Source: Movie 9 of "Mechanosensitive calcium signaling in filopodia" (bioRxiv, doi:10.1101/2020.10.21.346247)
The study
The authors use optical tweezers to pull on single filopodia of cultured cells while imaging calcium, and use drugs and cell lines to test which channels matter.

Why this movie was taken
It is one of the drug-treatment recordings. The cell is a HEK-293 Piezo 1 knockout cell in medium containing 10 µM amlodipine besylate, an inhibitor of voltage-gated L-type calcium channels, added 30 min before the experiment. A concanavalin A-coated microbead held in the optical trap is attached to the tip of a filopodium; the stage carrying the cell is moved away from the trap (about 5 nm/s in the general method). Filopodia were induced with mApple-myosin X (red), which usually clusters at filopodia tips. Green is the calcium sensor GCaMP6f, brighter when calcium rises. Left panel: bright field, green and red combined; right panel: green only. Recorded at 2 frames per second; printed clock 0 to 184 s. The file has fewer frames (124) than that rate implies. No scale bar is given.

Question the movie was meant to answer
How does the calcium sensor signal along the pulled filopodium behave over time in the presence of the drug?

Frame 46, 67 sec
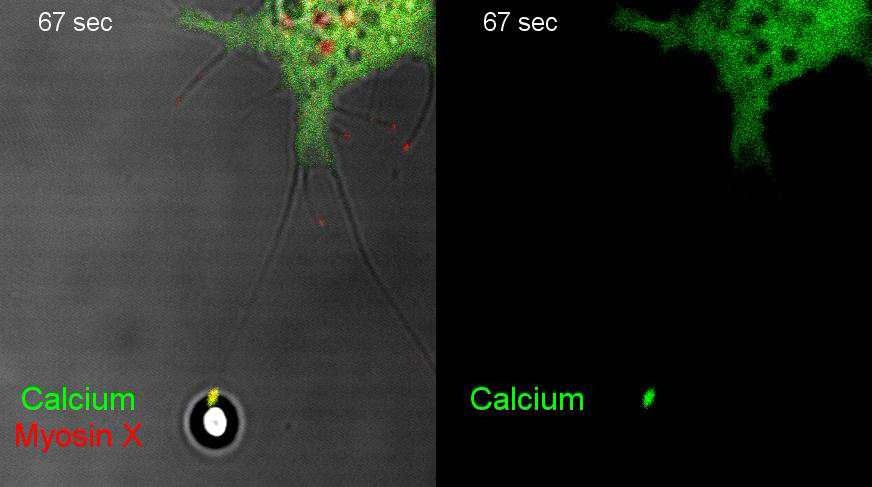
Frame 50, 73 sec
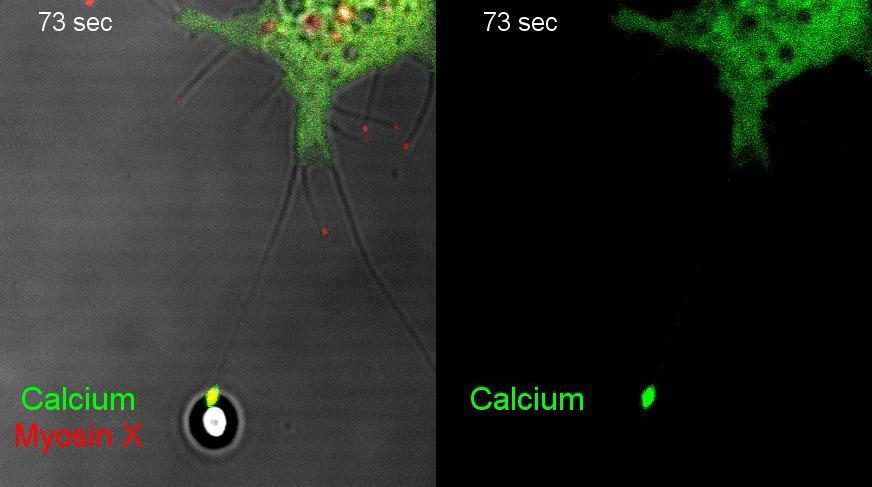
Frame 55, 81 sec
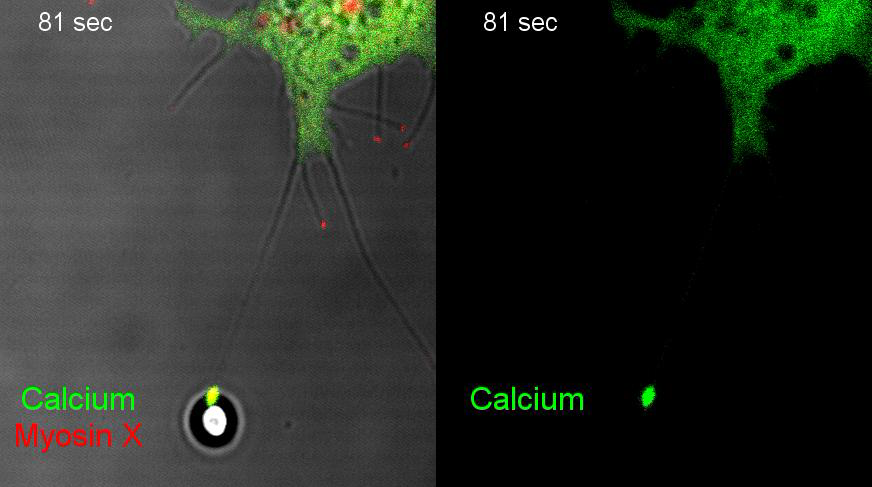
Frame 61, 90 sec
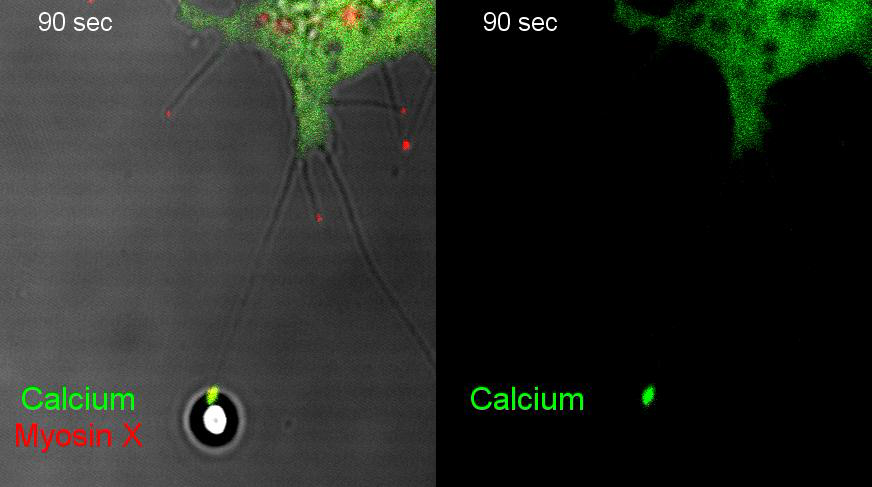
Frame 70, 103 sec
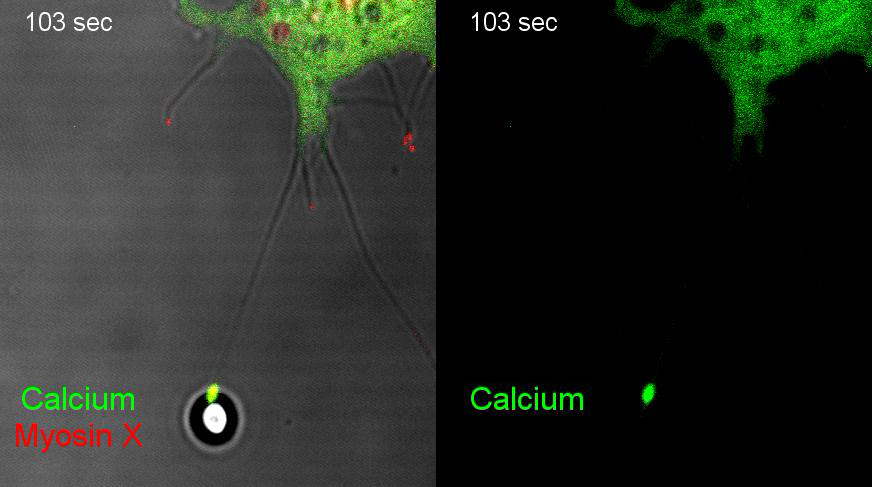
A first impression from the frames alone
The loaded tip switches to a lasting high GCaMP6f state that the shaft does not share and that survives separation. Seen: the tip spot rises modestly from about 51 s, dips at 64-65 s, more than doubles between 65 and 70 s, and stays bright to 184 s, about 40 s after the last visible connection. Myosin X at the same spot does not rise with it, and the cell body brightens little. The shaft clears at 90 and 121 s while the tip stays high. Known: calcium should move between connected cytoplasmic compartments within seconds over a few micrometres, unless buffered or pumped. Inference: the tip may have become a poorly connected or sealed compartment around 65-70 s, well before the visible break. Alternatives are a local leak or damage at the bead contact, continuing entry balanced by pumping in the shaft, or a tilted, swollen tip holding more sensor. Display saturation hides later changes.

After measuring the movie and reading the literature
Calcium jumps at a pulled filopodium's drug-treated tip
In one cell given a calcium-channel blocker, which its authors show as a suppressed response, the bead-held tip of the pulled filopodium switches abruptly to a bright calcium-sensor state and stays bright after the visible shaft pulls away, but the shaft brightens weakly just after the tip, so the tip was probably not sealed when it switched.

The tests that would settle this, tip bleaching, a volume dye and calcium removal on the same filopodium, cannot be run on a movie. What follows rests on one filopodium and one step.

A filopodium is a thin, actin-filled finger. Here its tip is held on a trapped bead while the cell is moved away, with amlodipine, an L-type channel blocker, in the medium. The first reader saw the tip turn bright and stay bright and suggested it was sealed off well before the visible break.

The brightening is real. Tip green rises at least 2.5-fold between 66 and 75 s and is still about 40k, against 21k before the step, at 184 s. Saturation makes this a lower bound. Focus does not step then, and the small red increase fits green leaking into red.

The claim that the shaft does not share the rise is only partly right. Near the tip, the shaft goes from almost nothing to a weak signal after the step, while parallel control lines and a neighbouring filopodium do not change. Focus exaggerates this: the shaft is brightest when focus is in a range never reached earlier. With focus matched it remains about five times higher than before (13 against 9 frames). The dark shaft at 90 s coincides with a focus step, and the shaft is not dark at 121 s near the tip. Early sealing is thus unlikely, not excluded.

The free end appears at about 131 s and springs back at 145-150 s. The remnant rounds up and keeps its green for 35-40 s. That fits a closed, calcium-loaded pocket, but the bead does not recoil, so an unseen membrane thread may remain.

Other movies are mixed. In Movie 10, same drug, the remnant stays bright for tens of seconds. In Movie 8 it fades within about 30 s. So a lasting remnant is seen in 2 of 3 separated filopodia, this one included. In the one calcium-free movie opened, the tip never rises. Entry of outside calcium at the tip is the best reading; channel, leak or poor removal cannot be told apart.

The paper plots the tip jump in Figure 4C but calls the cell strongly suppressed, because Figure 5 scores shafts and excludes the tip on the bead. The time after separation is almost all unplotted. Calcium entry at filopodial tips is already known from growth cones and cancer cells.

What is left is modest: the example of suppression contains a tip response. Whether this is common needs the unscored tip traces.

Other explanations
Poorly connected or sealed tip from 65-70 s: against, focus-matched shaft rise after the step; for, large base events at 114-116 and 124-126 s without a visible tip change, though the tip is saturated. About 15%.
Local leak or damage at the bead contact, as the entry route: for, sudden and lasting; against, sensor retained for about 2 min. About 25%, compatible with the best reading.
Steady entry balanced by pumping along the shaft while connected: about 35% as the cause of the plateau before 130 s, compatible with the best reading; not distinguishable here.
More sensor, tilt or volume: against, focus marker is smooth (226 to 220) over 66-72 s and red does not step beyond likely leakage; a volume dye is lacking. About 10%.
Bead autofluorescence or dead sensor: against, reversible bead-tip signals in Movies 10 and 5A and low, flat tip in Movie 7. About 3%.
Residual thin tether after visible separation: about 35%, because the bead does not recoil.

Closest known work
Nearest: source preprint 10.1101/2020.10.21.346247 (opened): the same tip step is plotted. Left as new: only its being named as a tip response in a cell scored by its shaft, and the remnant's lasting signal.
PMC3907062 (passages opened): localized calcium entries starting mostly at growth-cone filopodial tips (STIM1/TRPC1); same place, but spontaneous, fast and periodic.
PMC5146291 (passages opened): calcium entry at myosin-X filopodia tips through L-type channels; blockers, amlodipine among them, reduce filopodia; no pulling, no remnant.
PMC11473597 (not opened; search abstract only): migrasome vesicles on retraction fibres; similar shape only.
The search for a later published version did not return it.

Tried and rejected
Duplicated or spliced frames: none. Focus as cause of the 67 s step: rejected. Shaft clearing at 90 s as biology: rejected, focus step. Shaft clear at 121 s: not found. Shaft rise as focus only: tested by matching, control lines and neighbour filopodium; not sufficient to explain it, but focus inflates it. After the step shaft brightness correlates with tip green (rho 0.54) more than with the focus marker (-0.26, p 0.12), but those two correlate with each other (-0.46), so they cannot be fully separated. My earlier use of the 103 s joint rise as proof of connection: withdrawn as focus-confounded. Bead recoil as a break test: none seen, inconclusive. Late tip red falls from 17.7k to 0.6k after leakage correction; bleaching and loss of myosin X not separable. Generality of the lasting remnant: narrowed, Movie 8 speaks against it.

